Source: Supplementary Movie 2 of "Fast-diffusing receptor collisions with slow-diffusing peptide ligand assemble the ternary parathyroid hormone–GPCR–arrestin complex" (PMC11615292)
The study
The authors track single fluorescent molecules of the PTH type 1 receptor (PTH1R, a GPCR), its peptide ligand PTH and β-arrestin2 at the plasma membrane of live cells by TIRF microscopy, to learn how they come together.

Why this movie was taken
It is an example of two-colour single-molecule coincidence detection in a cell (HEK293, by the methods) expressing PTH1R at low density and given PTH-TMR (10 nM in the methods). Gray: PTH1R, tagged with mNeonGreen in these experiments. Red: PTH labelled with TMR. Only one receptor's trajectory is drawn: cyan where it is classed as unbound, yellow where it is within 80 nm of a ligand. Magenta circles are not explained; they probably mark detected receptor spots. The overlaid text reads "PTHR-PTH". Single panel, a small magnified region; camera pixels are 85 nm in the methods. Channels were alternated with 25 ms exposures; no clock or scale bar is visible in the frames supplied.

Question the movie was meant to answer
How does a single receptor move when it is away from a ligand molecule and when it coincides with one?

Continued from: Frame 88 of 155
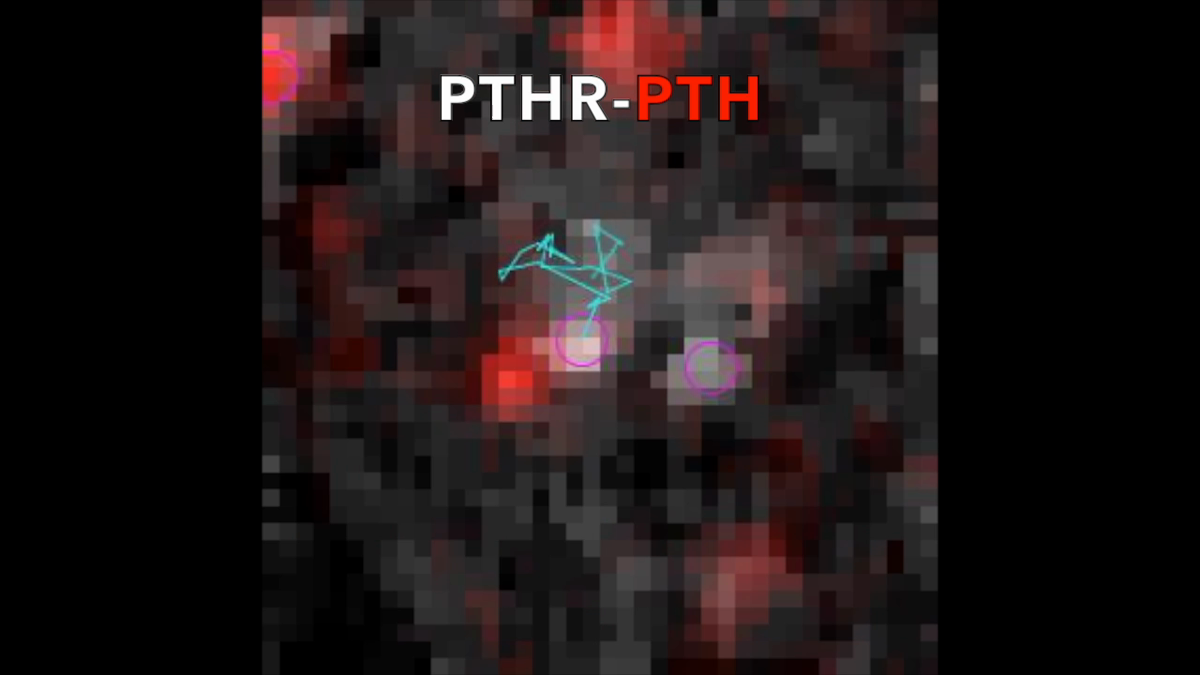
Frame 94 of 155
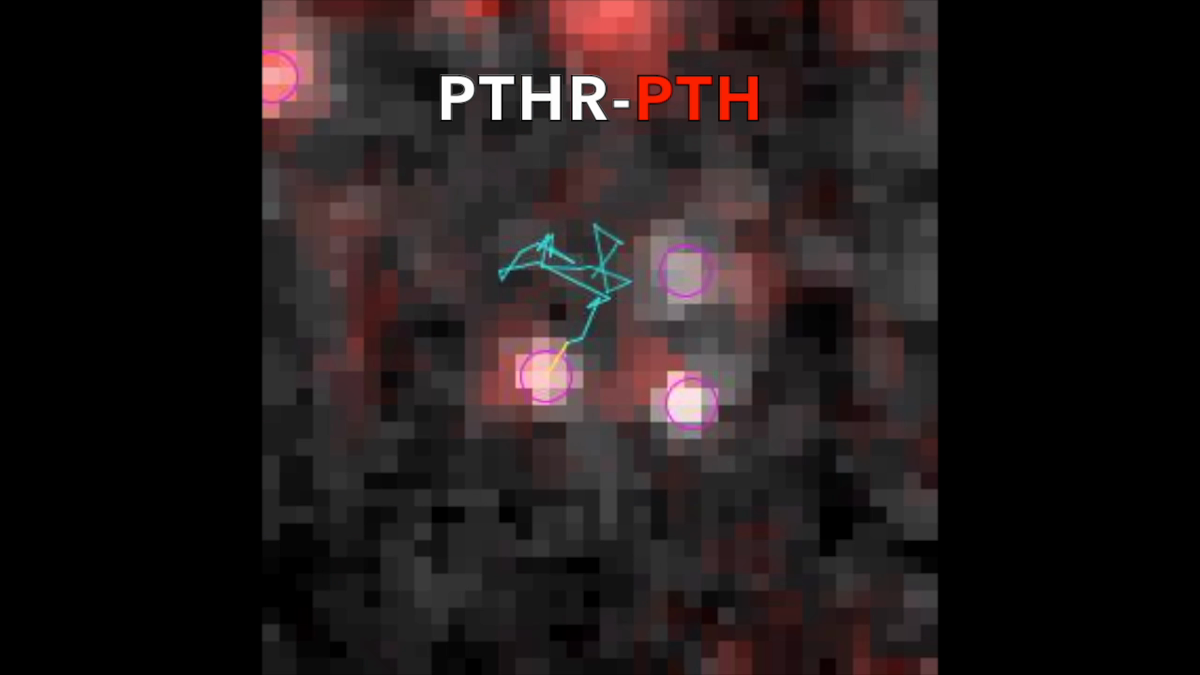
The tracked PTH1R has met ligand, its first scored encounter after a long unoccupied walk. It edged about 0.08 µm closer, then stepped about 0.20 µm into the PTH-TMR signal, and that last step is drawn yellow. The receptor closed the gap: the peptide had sat at nearly the same place for more than a second, if images are 50 ms apart, and is still there. Their centres look roughly 0.15 µm apart, but the bright receptor saturates the merged display, so overlapping ligand signal is partly hidden and its apparent dimming is unreliable. This suggests that a receptor drifted laterally into a peptide already held at the surface, rather than capturing one straight from solution. However, the peptide could be stuck to the glass or already occupy an undetected receptor, so even an 80 nm coincidence does not prove binding. The encounter step was no shorter than many unbound ones; slowing, if binding causes it, would have to show in later steps.

The upper-left receptor lost detection for one image, then reappeared in the same place over persistent PTH, modestly strengthening the case for a held complex. The central receptor was detected again and moved only about 0.03 µm with little PTH, another slow state without clear ligand.

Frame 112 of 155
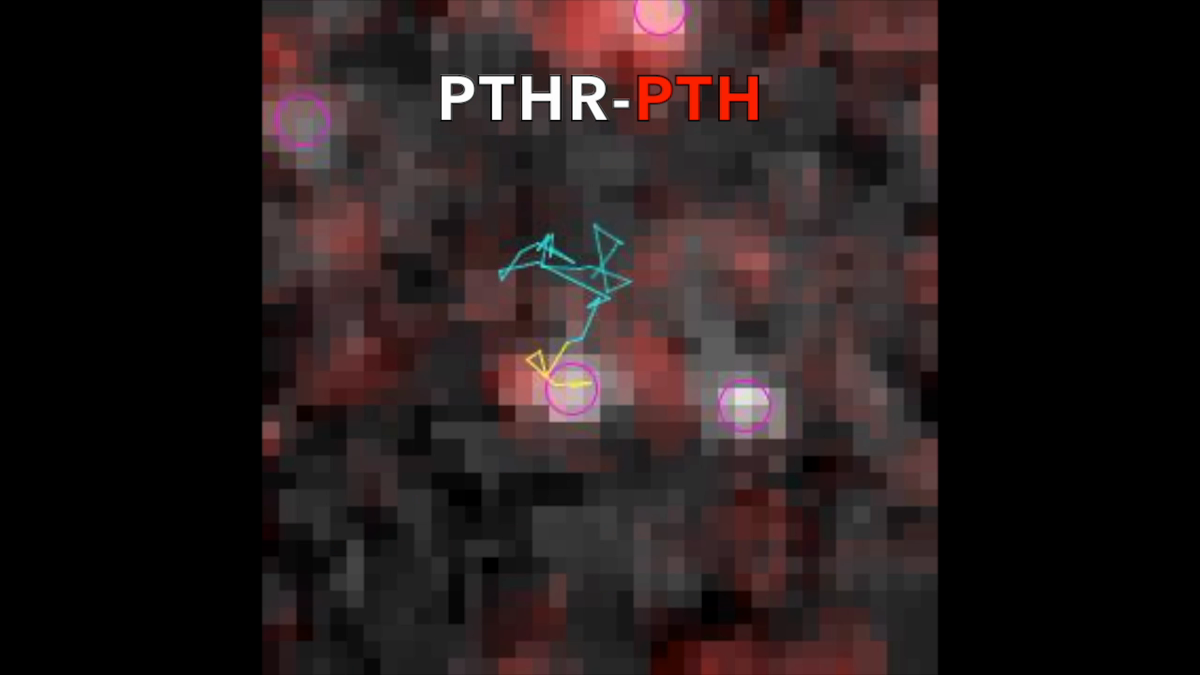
The tracked PTH1R has stayed near ligand for six images, without becoming immobile. Its yellow track has steps of about 0.07–0.17 µm that keep turning back within roughly 0.3 µm. The average, near 0.11 µm, is only a little below its unoccupied average of about 0.14 µm, but the 0.35–0.4 µm leaps are absent. A receptor tethered near the ligand would behave this way, but this receptor also lingered locally while unbound. Its lower neighbour, with little PTH, took steps of 0.09–0.23 µm.

The peptide did not travel with the receptor. PTH-TMR stayed at its site while the receptor slid from about 0.1 to nearly 0.4 µm away and came part-way back; the peptide's own signal weakened at the farthest point, then partly recovered. The track stayed yellow throughout, so the classification probably tolerates short ligand gaps; dissociation and rebinding, TMR blinking and chance proximity all remain possible.

The upper-left receptor twice moved about 0.25 µm off persistent PTH, weakening my earlier case for a held complex. At the upper cropped edge, a receptor was intermittently detected over lasting PTH, a new candidate complex.

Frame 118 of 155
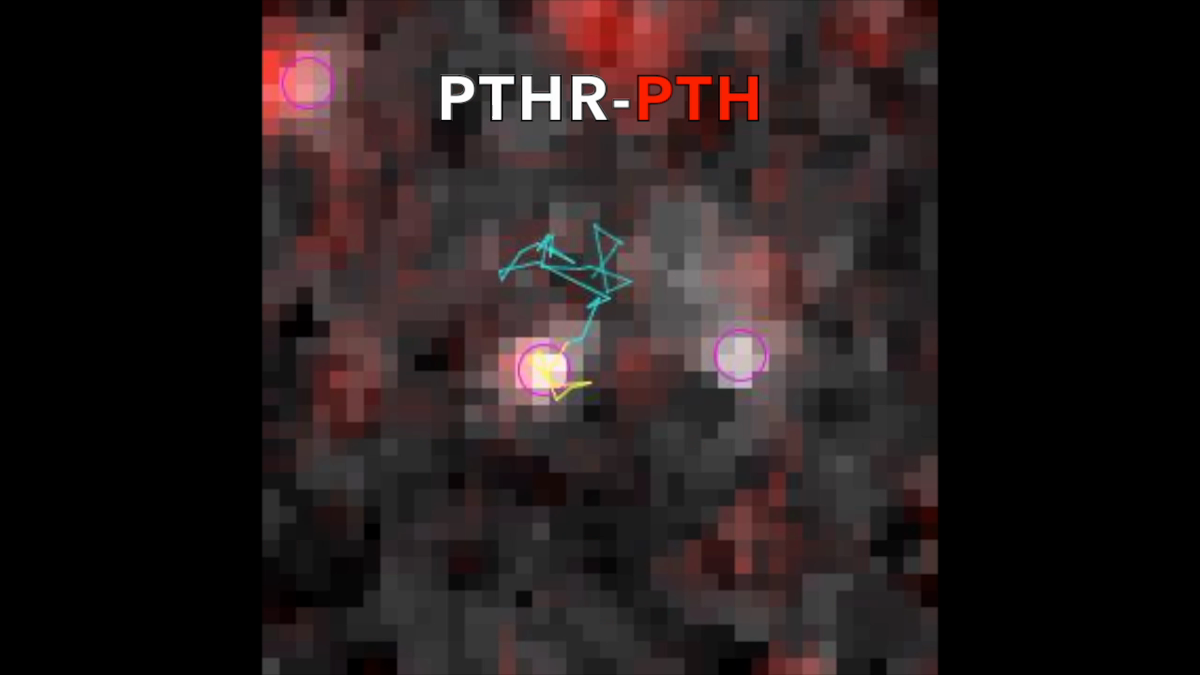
The tracked PTH1R is still lingering at the membrane site where it met ligand, and the case for association is somewhat stronger. It stepped about 0.09 µm, then about 0.16 µm back toward the point its yellow path keeps recrossing. PTH-TMR lay weakly to one side after the first step, then brightened over the receptor. Renewed overlap at a revisited site could mean peptide held there by a locally confined complex, repeated contact with fixed peptide, or TMR recovering from a blink. Another PTH spot, about 0.5 µm away, brightened and then faded as this overlap grew. Transfer is possible, but coincident fluctuations are simpler.

The neighbouring receptor moved about 0.19 then 0.08 µm with little PTH, so step lengths overlap between the two states. The upper-left receptor jumped about 0.22 µm, then moved only about 0.05 µm as edge PTH brightened against it, another brief candidate encounter. The upper-edge receptor lost detection while PTH persisted, leaving that complex unconfirmed.

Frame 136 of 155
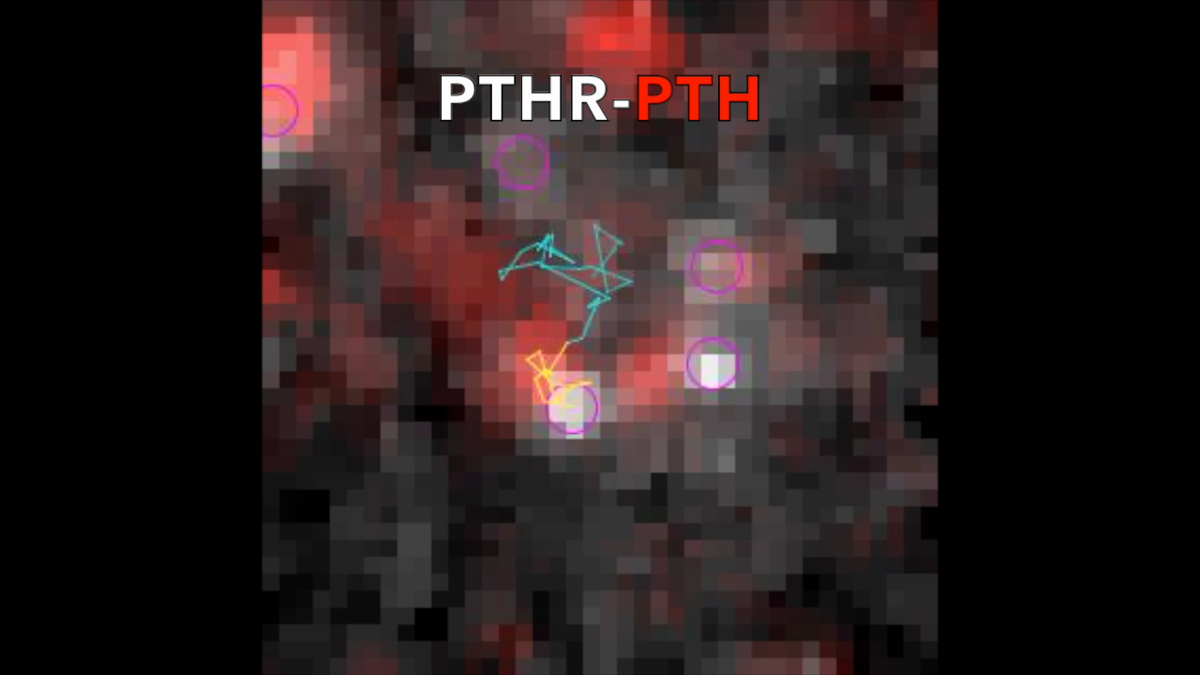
The tracked PTH1R shows its slowest interval yet at the ligand site: three successive steps of only about 0.04–0.07 µm, below one camera pixel, with strong PTH-TMR overlap. That fits a receptor-ligand complex held by a scaffold or the cortex. But mNeonGreen dimmed sharply in two of those three images, leaving mostly PTH signal, so these positions are less certain. The receptor then dropped below detection for one image while PTH weakened without vanishing, and a neighbouring receptor brightened. Receptor blinking explains this more simply than a complex leaving the evanescent field. The receptor returned about 0.14 µm away as PTH brightened again.

It has now stepped another 0.14 µm, to about 0.3 µm from the peptide, which did not follow. Bound partners should move together, so contact may have been lost, or the receptor may be roaming around fixed peptide; the track stays yellow.

The right-hand neighbour, with little PTH, made steps of about 0.17, 0.28 and 0.30 µm around a slow spell in which detection was once lost, so slowing is not exclusive to ligand. The upper-left receptor held near PTH for three steps, left, then apparently jumped over 0.5 µm, probably an identity swap.

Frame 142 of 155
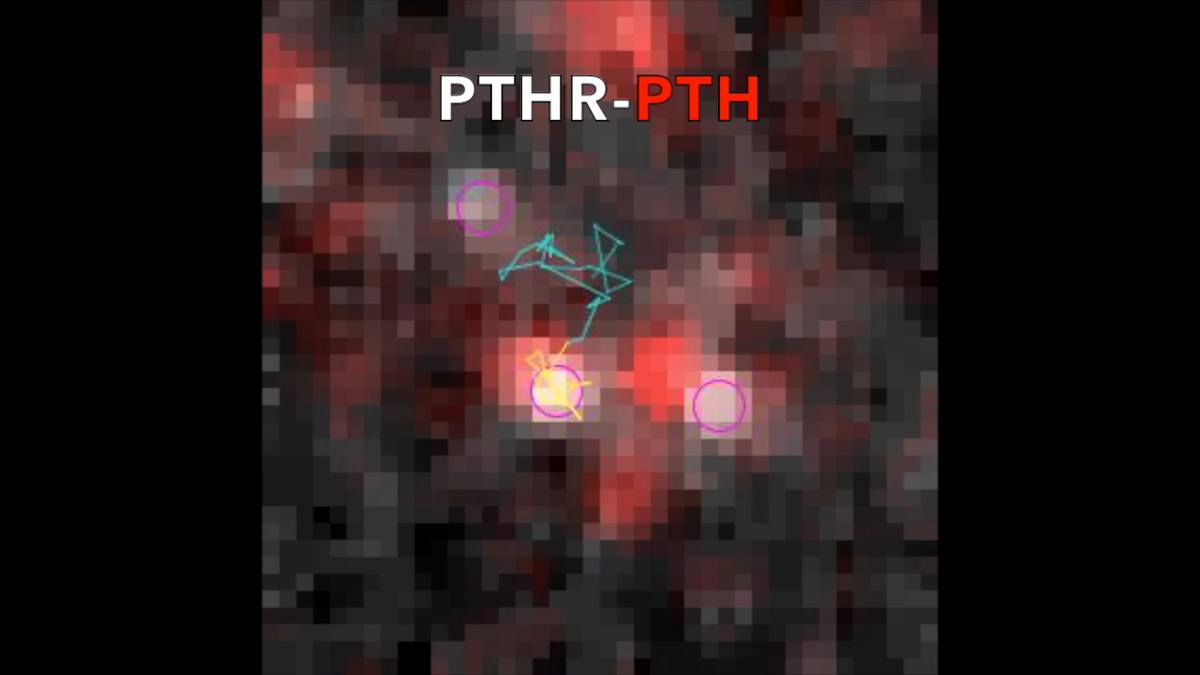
The tracked PTH1R has not broken away from the ligand site; it wandered a little farther and came back. It moved about 0.07 µm outward, reaching nearly 0.4 µm from PTH-TMR, which stayed bright where it was, then about 0.19 µm back over its own yellow path, where its spot again partly overlaps the peptide. Repeated return to peptide that hardly moves would fit a receptor confined in a cortical compartment or loosely tethered nearby, more than a receptor carrying its ligand. Their centres still look more than 80 nm apart, so continuous occupancy remains unproven despite the yellow call.

The right-hand neighbour provides a useful comparison: it moved about 0.15 µm toward another PTH spot, partly overlapped it, then moved about 0.17 µm away while that peptide brightened and stayed nearly in place. This looks like a passing encounter rather than durable capture.

At the upper-left edge, receptor detection was lost as PTH faded, through departure, blinking or bleaching.

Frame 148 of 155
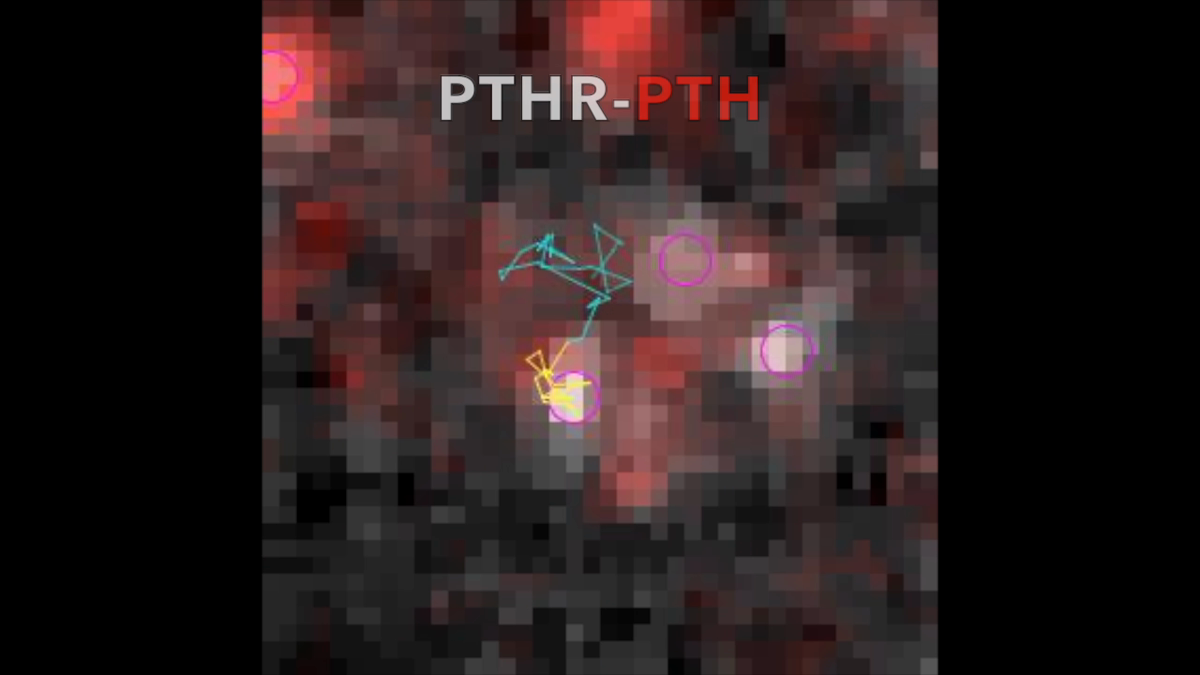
The tracked PTH1R remains at the site where it met ligand, but the PTH-TMR signal there is fading in place. The receptor moved about 0.09 µm, keeping weak peptide overlap, then about 0.17 µm back across its own path as compact PTH signal nearly disappeared. Its mNeonGreen spot stayed bright, so a shared drop in evanescent illumination is unlikely. Release, TMR blinking and bleaching remain open: the spot is not seen moving away, and it has dimmed and recovered at this site before. The lingering without clear peptide favours local confinement, though a silent, still-bound ligand is possible.

The right-hand neighbour, with little PTH, moved about 0.25 and 0.23 µm away from the peptide it had passed. That peptide stayed put, then dimmed, supporting a passing encounter. Yet another detected receptor moved barely 0.02 µm without clear overlap, so slowness still does not identify binding.

At the upper-left edge, a receptor was detected beside PTH, then stepped about 0.29 µm onto it, a fresh coincidence.

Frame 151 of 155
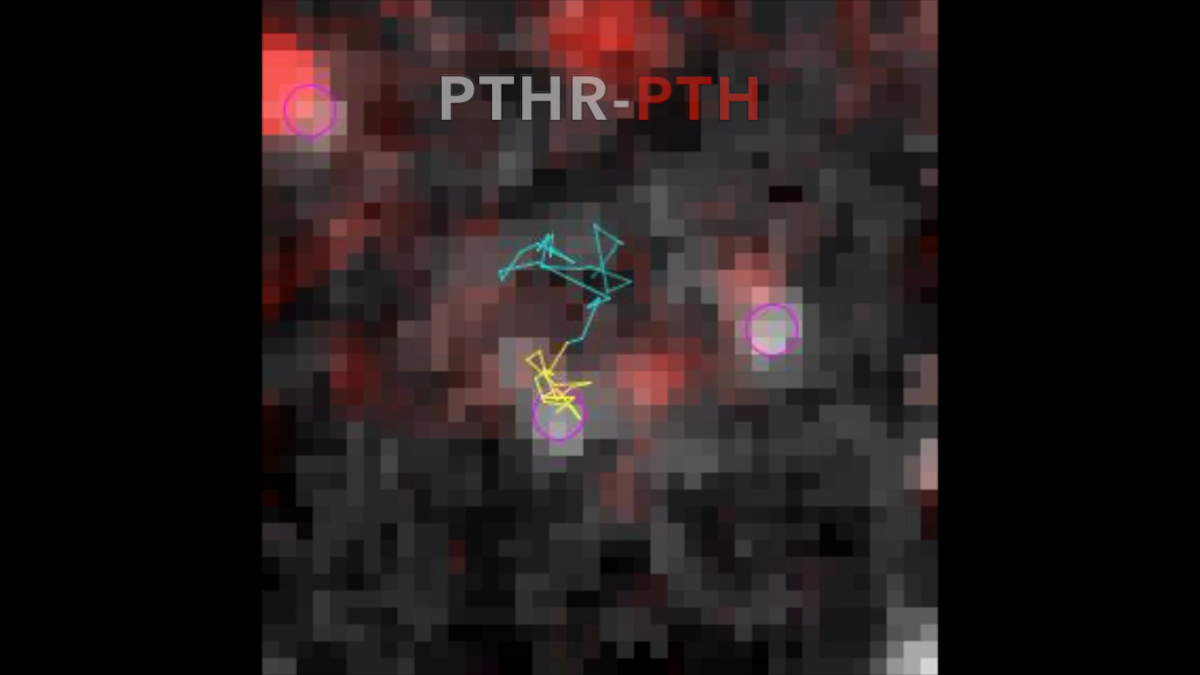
The tracked PTH1R stays in its small patch of membrane although no compact PTH-TMR signal remains over it or at the old ligand site. It moved about 0.12 µm, within the range of its earlier yellow steps. The nearest compact PTH signal is roughly 0.5 µm away, so visible overlap does not support the continuing yellow call. Release is possible, as is bound peptide whose TMR has blinked or bleached. The receptor's mNeonGreen also dimmed by roughly a quarter, so a brief move upward in the evanescent field is again possible, but two independent fluctuations would look similar. Staying local without visible ligand favours confinement by the cortex or a scaffold, though one step is weak evidence.

At the upper-left edge, the receptor moved about 0.25 µm inward while PTH brightened behind it, so the fresh coincidence did not last as co-movement. A right-hand receptor moved about 0.13 µm toward PTH and now partly overlaps its edge, only a candidate encounter. The broad, faint receptor nearby lost detection.

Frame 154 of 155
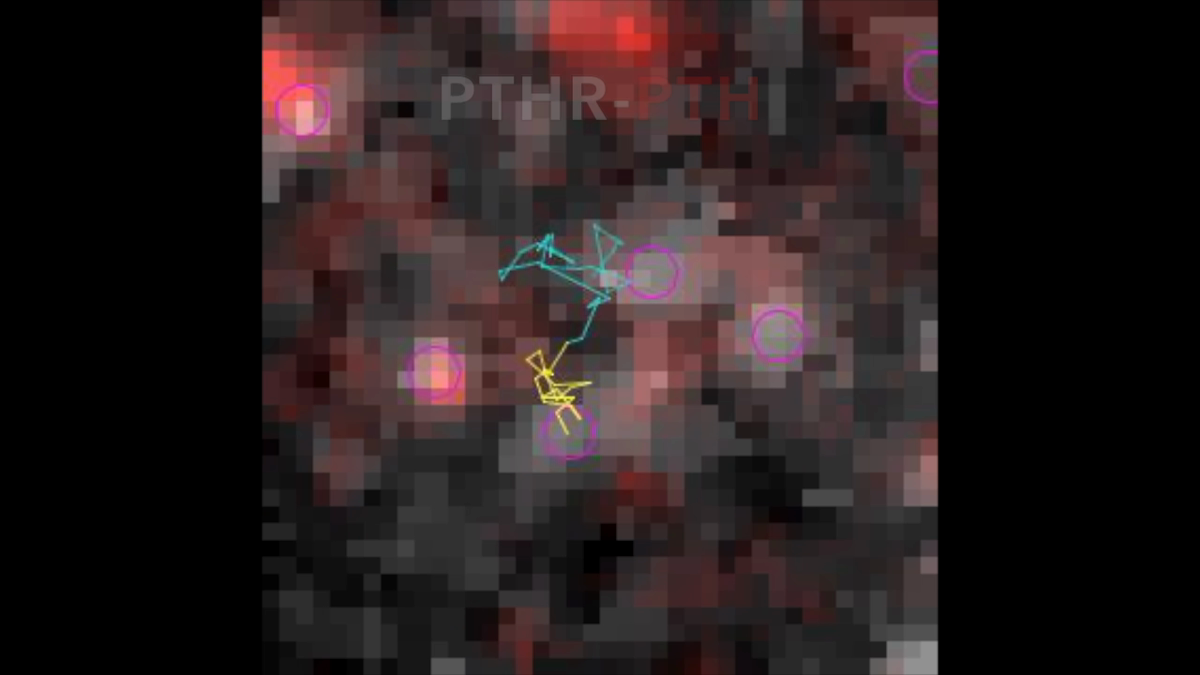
The tracked PTH1R is edging out of the patch where it met ligand, still without visible PTH-TMR. It moved only about 0.1 µm, another short step, yet this leaves it about 0.3 µm from the meeting point, near the limit of its yellow wandering. The nearest PTH signal has spread and dimmed about 0.5 µm away, so the yellow label again lacks visible support; release or a dark TMR remain possible. Loose, temporary confinement fits better than a fixed anchor. The receptor's spot has become broader and fainter, making this position less certain.

A receptor and PTH appeared together to one side, strongly overlapping. Recovery from dark states or fast diffusion into view could explain this, and one image cannot establish a complex. The upper-left receptor moved only about 0.04 µm beside persistent PTH, as a held complex might. But the right-hand receptor moved just as little while its nearby PTH faded, so slowness again fails to identify binding.

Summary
PTH1R diffuses laterally in the plasma membrane until it meets PTH; in other work, the peptide's C-terminal part grips the extracellular domain and its N-terminal part activates Gs through the core (PMC9586930). No signalling was imaged here. There is no clock; times assume one image per 50 ms, each repeated for three movie frames. The tracked receptor started unoccupied (drawn by frame 13, about 0.2 s) and mixed local dwelling with leaps of 0.35–0.4 µm, ranging over about 0.65 by 0.6 µm. Its eventual PTH partner appeared at frame 7 and hardly moved. By frame 88 (about 1.45 s) the receptor lay roughly 0.4 µm from it, and its yellow stretch began at frame 94 (about 1.55 s). It then wandered around this fixed peptide within about 0.3 by 0.4 µm for some 20 images (1 s), with its slowest steps between frames 118 and 136, when mNeonGreen also flickered. PTH faded in place by frame 151 (about 2.5 s), and the receptor edged outward, dimmer, by frame 154. Neighbouring receptors met PTH briefly and repeatedly.

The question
Partly. Near ligand the receptor's territory shrank more than its steps did. Steps averaged about 0.14 µm unbound (27 steps) and 0.11 µm in the yellow stretch (18 steps), not distinguishable statistically, although the leaps were absent. Mean-squared displacement levelled off near 0.03 µm² within about 0.2 s in yellow, against about 0.1 µm² when unbound. The 20 yellow positions spread 0.13 µm about their centre; every unbound run of that length spread at least 0.19 µm, and free walks built from the unbound steps are rarely as compact. This supports freer motion before the encounter and confined, not immobile, motion afterwards.

It does not show that binding caused the confinement. The receptor also dwelt locally while unbound (frames 40–64), and crowding permits identity swaps. Peptide and receptor did not move together: their apparent separation ran from 0.1 to 0.4 µm, beyond the 80 nm rule, although saturated overlap and possible channel offset blur that figure. By contrast, in the paper's movie of IA-PTH, receptor and ligand travel together along a long path. One trajectory cannot decide.

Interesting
First, PTH was already fixed at the surface about 1.4 s before the receptor reached it (frames 7–94). Receptors may capture surface-held peptide by lateral diffusion. Low to moderate confidence, since it could be stuck to glass, which the paper's Movie 1 shows densely decorated outside the cell, or sit on an unseen receptor. Test: compare encounters on receptor-free cells, with excess unlabelled PTH, and with a binding-deficient PTH1R.

Second, receptors slowed without visible ligand (frames 40–58 and 64–79), and the tracked one stayed local after PTH faded (frames 148–151). Scaffolds such as NHERF1, which binds PTH1R (PMC10987488), or cortical actin could create traps; GABA-B receptors are transiently trapped on actin through filamin A (PMC9810740). Moderate confidence in slow intervals, low in the cause. Test: disrupt actin or delete the PDZ motif.

Third, PTH overlap faded and returned during the yellow stretch (frames 94–142), possibly rebinding within a confined zone. Low confidence: the same spot dipped and recovered at frames 25 and 73 with no receptor near, so TMR flicker suffices, and the receptor's own movement explains other changes. Test: use a steadier dye, measure blinking on immobilised PTH, and compare revisit rates with randomised ligand positions.

